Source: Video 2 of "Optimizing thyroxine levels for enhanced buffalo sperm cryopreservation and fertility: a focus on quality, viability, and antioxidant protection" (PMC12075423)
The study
The authors add different amounts of the thyroid hormone thyroxine (T4, as levothyroxine) to a Tris–egg yolk extender used to dilute, chill and freeze semen from Italian buffalo bulls. They then measure sperm motility, other sperm quality measures and fertility.

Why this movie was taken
It is one of five motility movies, one per group of the main experiment (control without T4, 0.25, 0.5, 0.75 and 1 µg/dL). By its caption this one is the 0.25 µg/dL group, the lowest T4 dose in that set. According to the methods, semen was diluted to 80 million sperm/mL, and 5 µL was placed in a Makler chamber at 37°C and analysed with a computer-assisted sperm motion system. Single panel, light microscopy; no fluorescent marker or stain is mentioned for the motility test. The caption does not say whether the semen is equilibrated (4°C for 4 h) or frozen–thawed. The file has 187 frames, 800 by 600 pixels; frame interval, magnification and scale are not given, and no clock or label is printed.

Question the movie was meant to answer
How do buffalo sperm move in extender containing 0.25 µg/dL thyroxine?

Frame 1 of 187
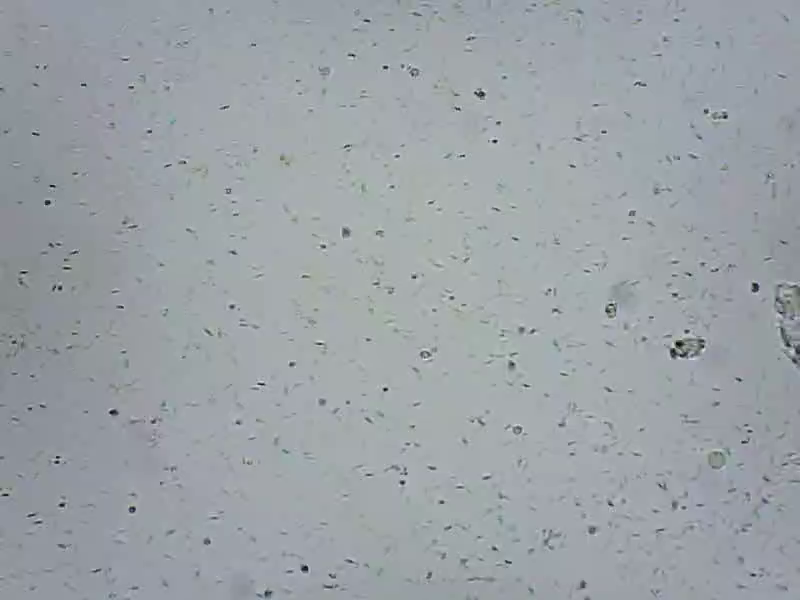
Each buffalo sperm is a self-propelled cell: a flat head carrying compacted DNA and the acrosome, a midpiece sheathed in mitochondria, and a long flagellum. Dynein motors burn ATP from mitochondria and glycolysis to slide the axoneme's microtubules, and cAMP and calcium signals tune the beat. The Tris buffer holds pH and osmolarity, while egg-yolk lipoproteins protect the membrane during cooling. The experiment asks how sperm swim with 0.25 µg/dL thyroxine. Because mature sperm are almost transcriptionally silent, a hormone effect would probably be non-genomic, through mitochondria or cAMP. Work on human sperm is not one-sided: 0.2 µg/dL thyroxine raised hyperactive motility [PMC4948073], whereas another study found a rise in progressive motility at its lowest dose and a fall at higher ones [PMC6571713].

At this moment several hundred sperm lie dispersed through the thin chamber as small dark heads, mostly single, with no large head-to-head clumps, so agglutination is not obviously restraining them. Some heads are sharp and others faint, probably because they sit at different depths or tilts, and tails are mostly unresolved. The round bodies and larger irregular masses among them are probably yolk globules and extender aggregates. Many heads share a roughly similar orientation, which could reflect swimming direction or fluid drift. One still frame cannot separate live swimmers from immotile cells, and a thyroxine effect would need the control for comparison.

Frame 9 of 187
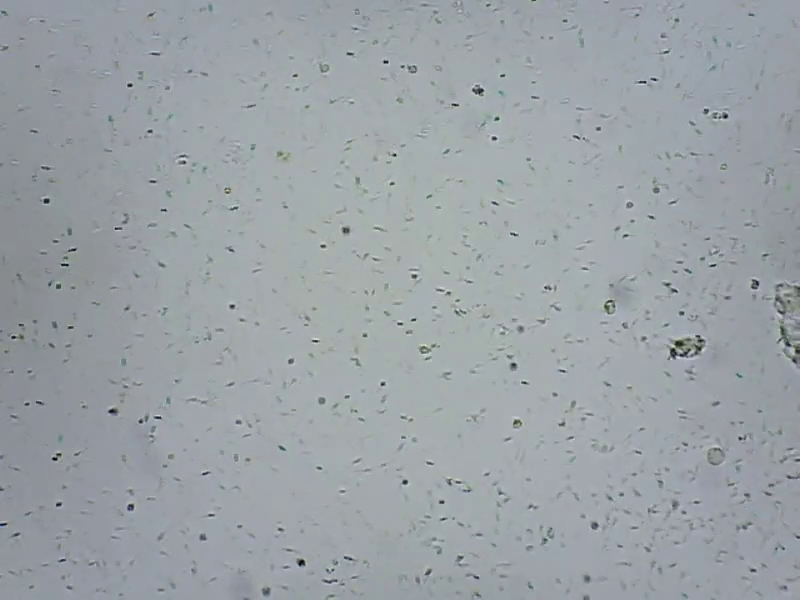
Two behaviours are mixed in this sample: a minority of sperm swim under their own power, while most of the sharp heads are only carried. Some heads leave their places from one frame to the next, which needs flagellar thrust. About two-thirds of the sharper heads, however, can be followed through the whole interval, and they shift together with the free yolk globules, by only about half a head length, while the large aggregates stay fixed. That common creep is fluid drift, not swimming.

At this scale water is effectively viscous and a sperm does not coast, so the swimmers must keep hydrolysing ATP with dynein, whereas carried heads may have inactive axonemes or beat too weakly to progress. The shared head orientation persists and lies across the drift, so this creep does not explain it. Some heads sharpen or fade, probably as flat heads roll with the beat or change depth. Without a frame interval or scale I cannot give a speed, nor attribute the mixture to thyroxine.

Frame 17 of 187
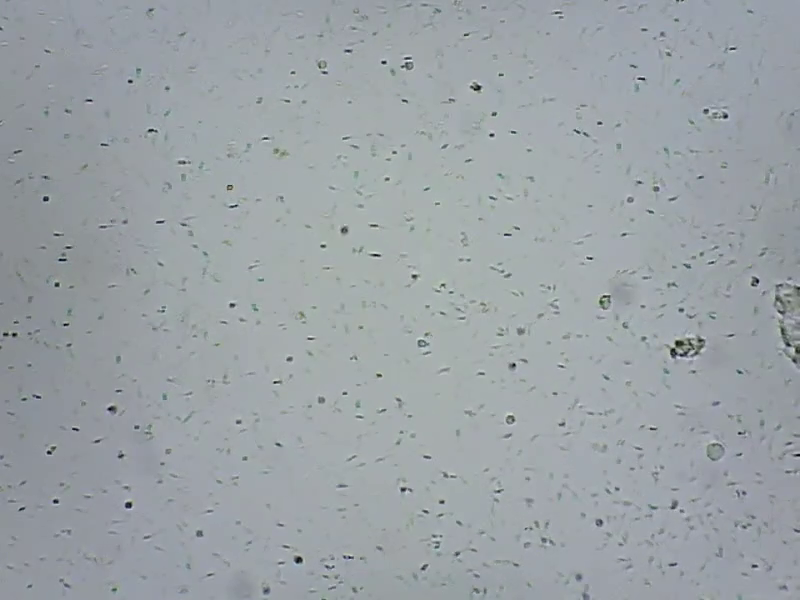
The population stays split between swimmers and carried cells: some heads leave their places from frame to frame, while about two-thirds of the sharp ones creep slowly with the yolk globules. There is no wave of stalling and no new clumping. In the swimming fraction this is consistent with continued ATP supply to the dyneins, though so short an interval says nothing about endurance.

The egg-yolk particles show what the fluid is doing. Most free globules creep slightly in a similar direction, while the large aggregates and some dark bodies stay put, probably resting on or stuck to the glass. A weak flow would explain that creep, with some stirring by the swimmers perhaps added.

Among the non-swimmers a minority of elongated, head-shaped bodies, including small groups, hold nearly the same place and arrangement. Some are probably attached to the glass; with tails unresolved, I cannot tell dead cells from live ones beating in place. Nothing here isolates a thyroxine effect.

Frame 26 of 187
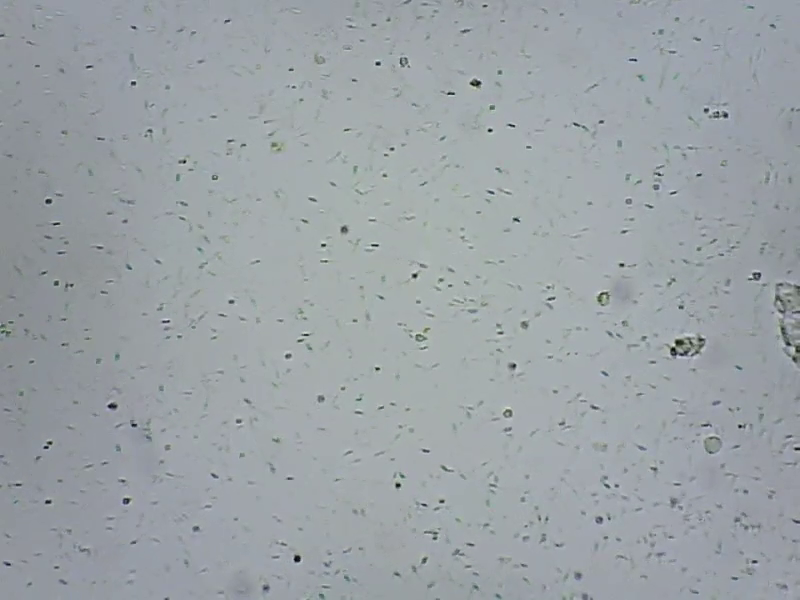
The swimming sperm keep going without visible slowing. In single-frame steps the heads that can be linked advance roughly half to nearly one head length along nearly straight paths, about ten times faster than the yolk globules creep, so flagellar thrust is clear in this fraction. They are the minority: about 70% of the sharp heads only creep with the fluid through the interval. Heads neither gather around the yolk aggregates nor clump together.

The creep of the free yolk globules continues slowly in the same general direction, by about half a head length or so, which favours a weak residual flow over random stirring by sperm. This helps with the non-swimmers. A few head-shaped bodies near the large aggregates hold their position and angle while a neighbouring globule creeps past. A freely suspended dead sperm should drift like the globule, so these cells are probably attached to the glass, although flow near the surface is slower. Attachment does not prove death, because a stuck sperm can still beat an unresolved tail.

Motility is therefore sustained but mixed; its dependence on thyroxine remains untested here.

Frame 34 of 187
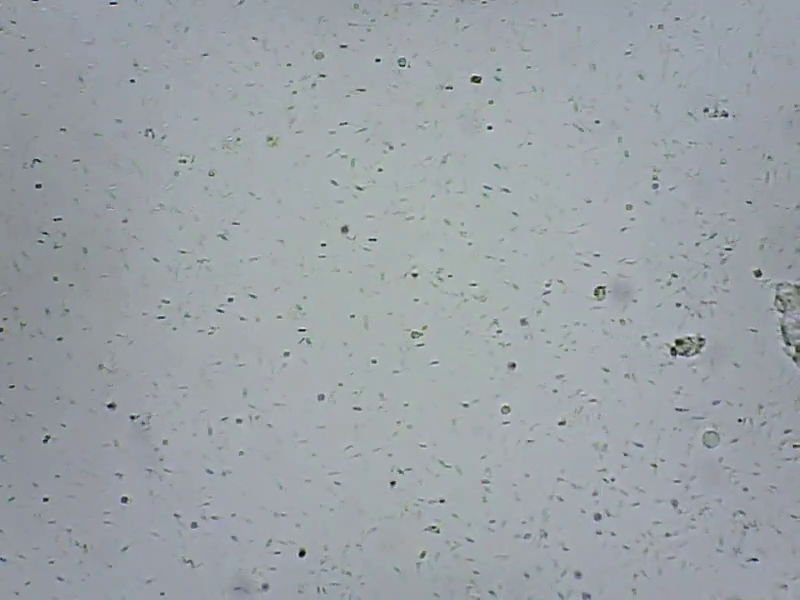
The swimming fraction keeps moving, with no sign of stalling or clumping, so these flagella are probably still supplied with enough ATP to beat. About two-thirds of the sharp heads still only creep at the pace of the yolk globules.

What the sperm push against is now clearer. Most free yolk globules still creep the same way, but one dark round body near the lower edge has edged sideways against that drift, and another at the opposite side of the field has travelled farther than most, mainly early in the interval. I therefore overstated uniform flow earlier: weak flow probably combines with local pushes, since beating flagella stir viscous fluid and can bump particles. Slower motion near the glass could explain lagging bodies, but not sideways reversal.

A few head-shaped bodies between the yolk aggregates still keep their place and angle, which continues to fit attached cells. This remains a mixed population with no readable thyroxine effect.

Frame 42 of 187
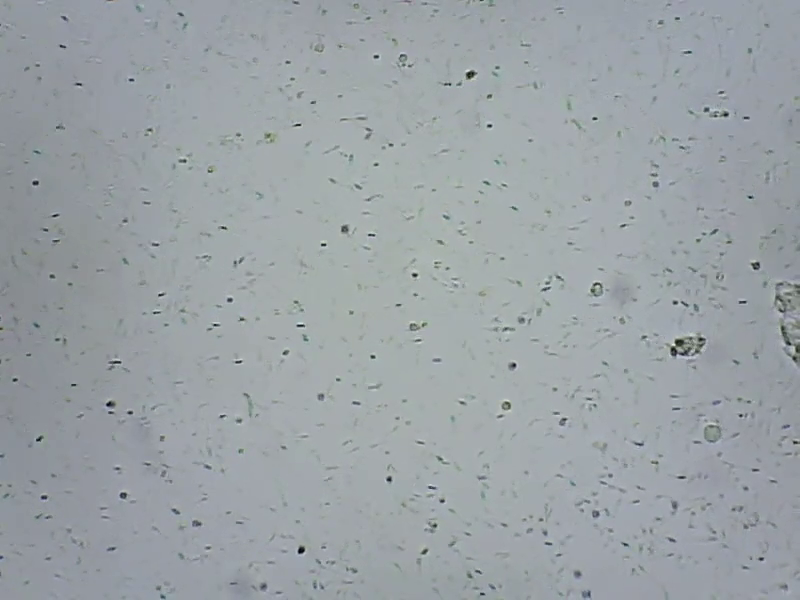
Two kinds of sperm now separate more clearly: cells moving by flagellar thrust, and cells carried by the fluid. Some heads still appear and vanish between neighbouring frames, some as elongated smears that are probably fast swimmers blurred during exposure. But most sharp, dark heads, about 70% of them, can be followed throughout while creeping a short distance in the same direction as nearby yolk globules; a pair upstream of the yolk aggregates keeps its spacing and angle as it does so. They behave like passive particles, so they are probably immotile or too weakly beating to progress. Others hold still, as expected of attached cells.

Among sharp heads, then, being carried is the common state and swimming the exception. Fast swimmers are harder to see sharply, so this need not be the proportion in the whole sample. Failed progression could reflect membrane damage, low ATP or an inactive axoneme, which head positions cannot distinguish. Swimming continues without visible slowing, and nothing here reveals a thyroxine effect.

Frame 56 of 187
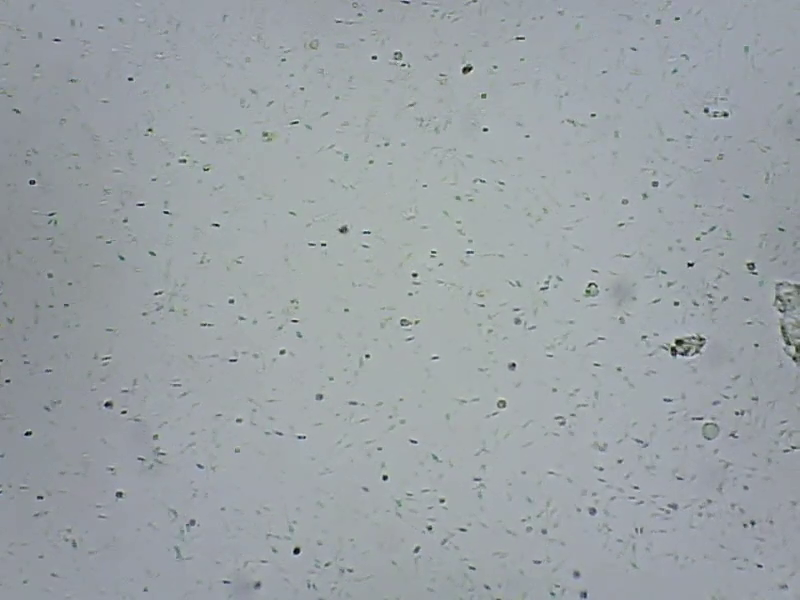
The sperm keep swimming, and no slowing or clumping is visible. Small heads still redistribute between neighbouring frames, most clearly around the yolk aggregates, so at least part of the population is probably still supplying its axonemal dynein with ATP.

The fluid that carries the other cells changes course here. The free globules, which had crept one way since the start, now swing sideways by roughly 60°, and the carried sperm heads swing with them, while the large aggregates stay put. A turn shared by globules and heads fits a change in chamber flow better than separate pushes from flagella. The distances still differ from globule to globule; flow in a shallow chamber is slower near the glass, so depth could explain much of this spread. Drift distance alone therefore cannot identify weak swimmers, but turning with the globules strengthens the passive reading of creeping heads.

Near the aggregates, a compact dark body appears partway through and then holds its place. It may have settled on the glass or come into focus, and I cannot tell whether it is a sperm.

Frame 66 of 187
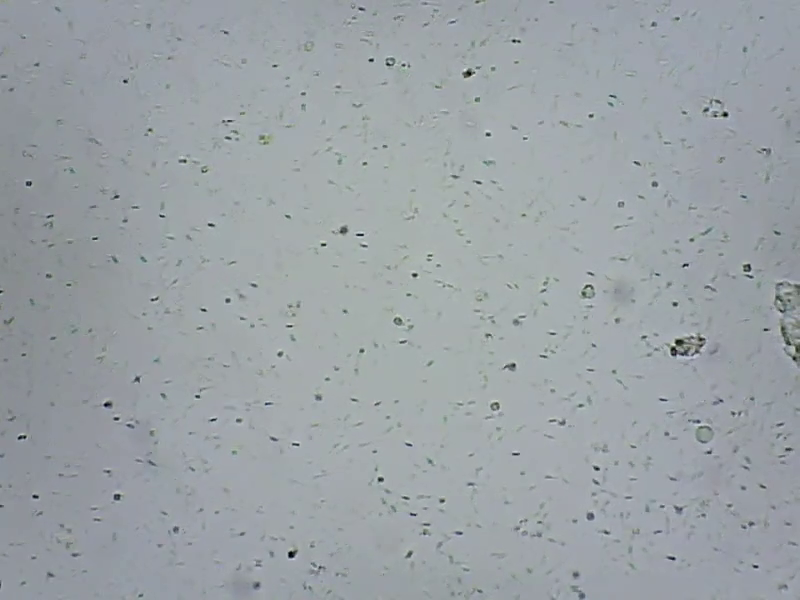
The swimming fraction keeps moving without visible slowing or clumping: small heads still change places between neighbouring frames, so some flagella are probably still well supplied with ATP. The clearer result is the non-progressive group. The drift has finished turning through more than a right angle, and most free globules now move sideways and partly back the way they came. Most sharp, dark heads follow them, over a similar distance, as expected of suspended cells making little headway. A neighbouring pair keeps its spacing, angle and place, and is probably attached to the glass.

The compact dark body near the aggregates, if it is the one I described as holding its place, now creeps steadily alongside a nearby globule. That weakens my suggestion that it had settled on the glass; coming into focus fits better.

A reversal of one component of the drift looks like a particle moving against the flow, so such motion no longer needs flagellar pushing to explain it. The mixture of swimming and passive cells persists, with no thyroxine effect separable here.

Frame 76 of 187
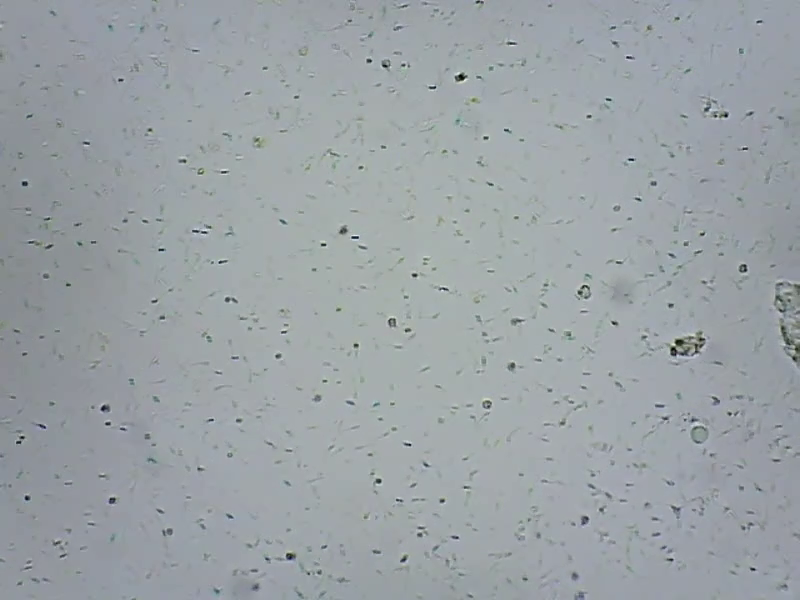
The sperm population keeps swimming at no visibly lower vigour: small heads still change places between neighbouring frames throughout the chamber, so in this fraction axonemal dynein is probably still turning ATP into thrust. Several heads lie close to a large pale globule by the end, but they remain separate, which looks more like chance crowding than agglutination.

The passive fraction persists too. In mid-chamber, a sharp, dark head creeps a short way along the established drift toward a dark particle that stays put, while most free globules creep the same way. Because that particle and the large aggregates are fixed, the creep is not a shift of the whole chamber. The head is therefore probably suspended but making little headway, whereas a neighbouring dark body that does not move is probably attached.

Such close neighbours behaving differently fits differences in attachment or depth, and reveals neither viability nor a thyroxine effect.

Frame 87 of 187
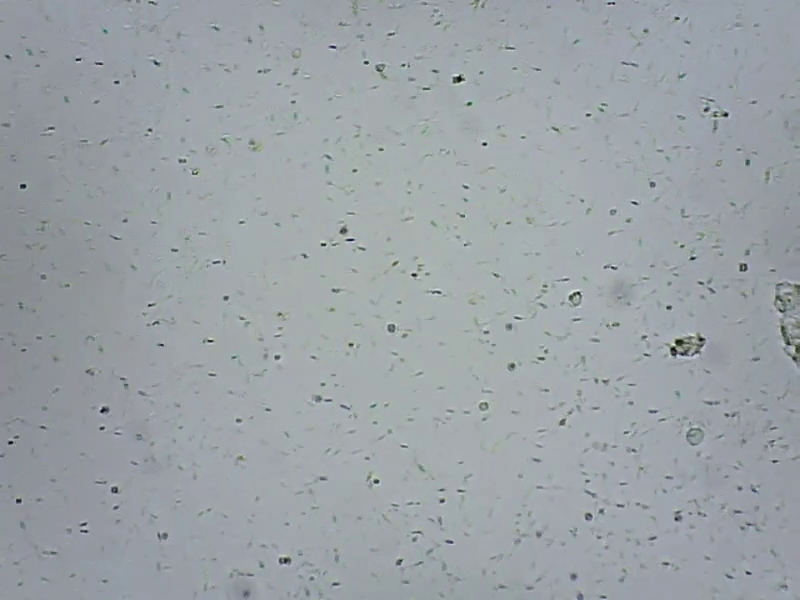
The sperm keep swimming without visible slowing, and their crowding proves transient. The heads gathered near the large pale globule have thinned and rearranged, supporting chance crowding over agglutination. Below that globule, a small star-shaped group gives way to a single compact round body in nearly the same place. Probably a few sperm overlapped a yolk particle and then moved off or changed angle, although a focus change could look similar.

The passive fraction is unchanged: in mid-chamber, the sharp head beside the fixed dark particle creeps on slowly with the drift, as does another head nearby, while two neighbouring dark bodies stay in place. Globules show how uneven the transport is, since most follow the drift but at least two shift against or across it. Local stirring by flagella could push them, so small displacements still cannot separate weak swimmers from carried cells, or reveal a thyroxine effect.

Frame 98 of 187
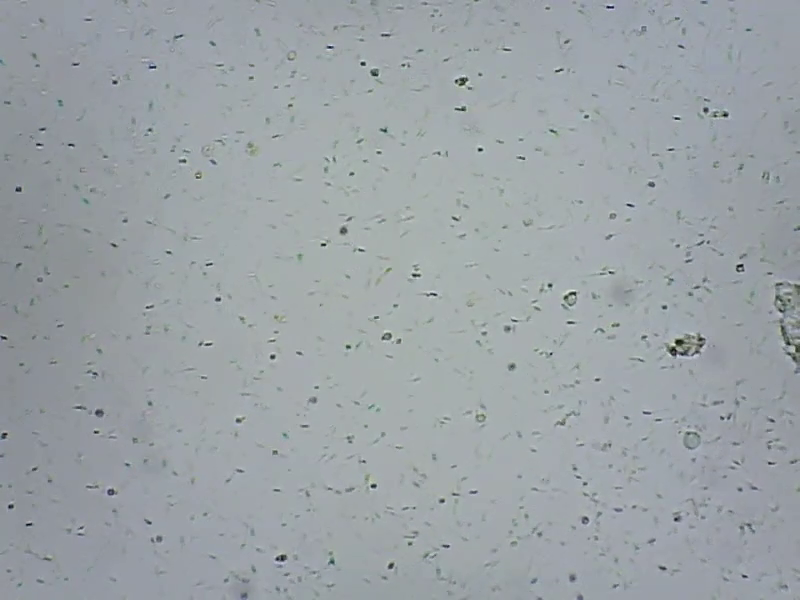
The swimming fraction keeps moving with no visible slowing, and encounters are still brief. Upstream of the yolk aggregates, several dark heads converge midway into one compact, overlapping cluster, then separate within a frame or two and lie spread out by the end. Membranes bound together by agglutination should not part so quickly, so these cells probably crossed at different depths or collided briefly. Below the aggregates, a small dark particle becomes flanked by a short row of heads that persists to the end. Sperm may be pausing against yolk material, or merely overlapping it.

Near the fixed dark particle in mid-chamber, the sharp head I called creeping dims over several frames while continuing its slow creep, and is only a faint trace by the end; two dark neighbours barely move. Gradual fading along the drift fits a carried head tilting or leaving focus better than a swim away, so the passive label stands.

Most free globules creep onward along the turned drift. A few depart from it, one sideways in the opposite sense and one slightly back, which could be local stirring by flagella or uneven flow. No thyroxine effect can be separated.

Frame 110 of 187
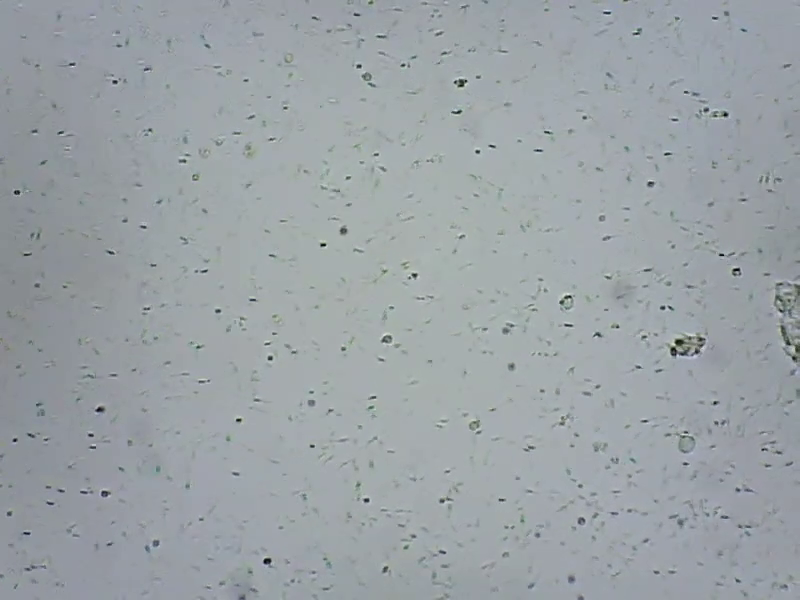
Sperm keep swimming without visible slowing, and the larger non-progressive fraction persists beside them. Some small heads redistribute between neighbouring frames, whereas upstream of the yolk aggregates a V-shaped pair keeps its angle and creeps slowly along the drift, about as far as the large globule nearby. The pair therefore behaves like suspended, carried material rather than cells stuck to the glass: probably two immotile or joined sperm, or one bent cell. Beside it, a sharp head becomes distinct partway through and then stays put. A swimmer may have stuck there, but a cell rolling into focus would look the same.

Contacts around yolk material vary in duration. Below the aggregates, a small irregular group holds its place for most of the interval and then thins, which argues against firm agglutination there. Heads are still crowded around a dark particle farther below.

Most free globules continue along the established drift, two near the lower edge farther than most, while several dark particles remain fixed. None of this isolates a thyroxine effect.

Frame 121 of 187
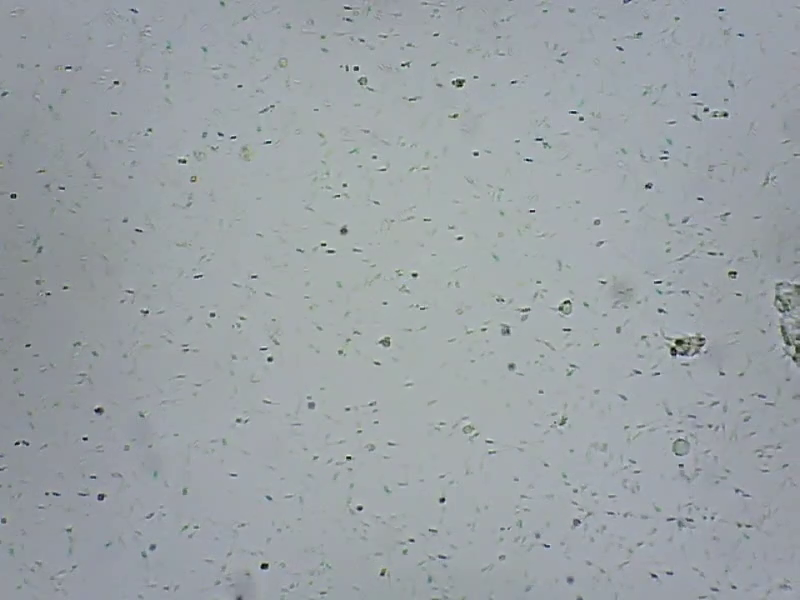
The swimming fraction keeps moving with no visible slowing, and one group I took for passive has changed shape. The V-shaped pair upstream of the yolk aggregates gives way within a frame or two to a single dark head, which stays there and goes on creeping with the drift. A sharp head beside it creeps about as far. One member of the pair may have swum off or tilted out of view, or a single bent cell may have turned. The remaining head still behaves as carried, so the passive reading survives for at least that cell.

Similarly, a dark head just below the large pale globule creeps with it, keeping nearly the same spacing throughout. That fits a cell carried by the fluid with little thrust of its own, though attachment to the globule is possible. Farther below, heads remain crowded around a dark particle, and some neighbours form a loose row; with tails unresolved, adhesion, slow swimming and overlap remain possible.

Most free globules continue the same slow drift. None of this reveals a thyroxine effect.

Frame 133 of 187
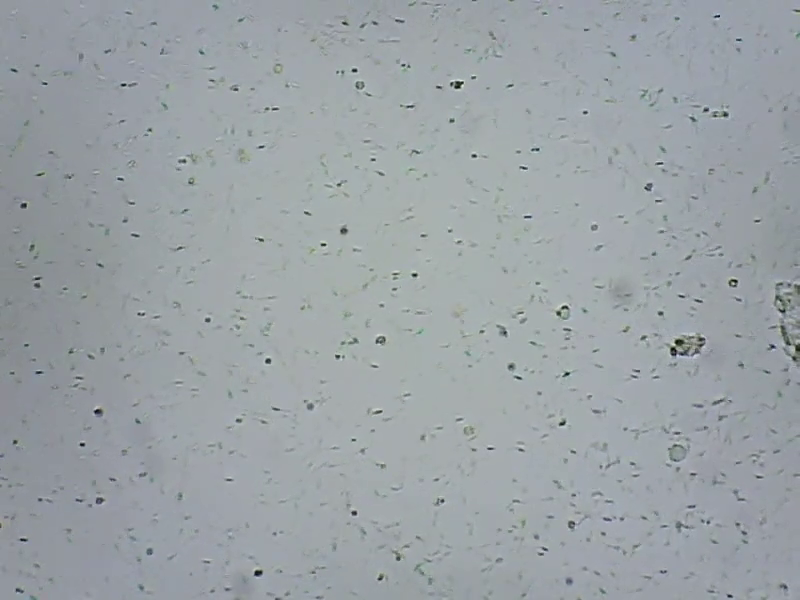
The swimming fraction keeps moving without visible slowing, and the crowd below the large pale globule loosens. The row of heads beside the dark particle breaks up gradually, leaving only a few near it at the end, so most were probably slow swimmers, briefly delayed cells or chance overlaps rather than firmly bound. The head that crept with the globule dims but remains just beneath it, the gap narrowing slightly as the globule moves on. Shared drift at slightly different depths would do this; a change of tilt probably explains the dimming, and rigid attachment is less likely because the spacing changes.

Most free globules continue along the established drift, while some dark particles stay fixed. One dark round body near the chamber's left side also holds its place throughout while smaller bodies near it creep past, so it is probably resting on or stuck to the glass. No thyroxine effect can be separated.

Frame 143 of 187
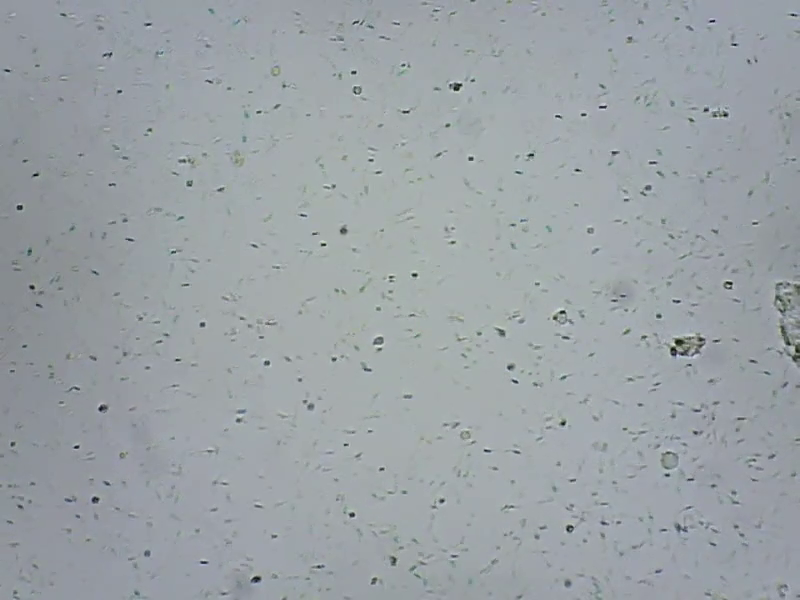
The swimming fraction keeps moving without visible slowing, and crowding again proves temporary. Between the smaller yolk aggregate and the large pale globule, dark heads and faint streaks, perhaps tails, gather into a loose patch midway and thin again by the end. Swimmers probably converged at different depths or briefly hindered one another, since firmly bound membranes should not disperse so readily.

The weakly progressive fraction persists. Beside a fixed dark particle in mid-chamber, two neighbouring heads keep close to the same spacing while creeping about as far as nearby globules. Shared flow is the simplest explanation, as independently beating flagella would probably separate them, although they might be joined.

The dark body near the chamber's left side, which had held still, starts to move early in this interval and edges smoothly against the drift by about half its own width. A sperm pushing or tethered to it, or local flow, could do this. No thyroxine effect can be separated.

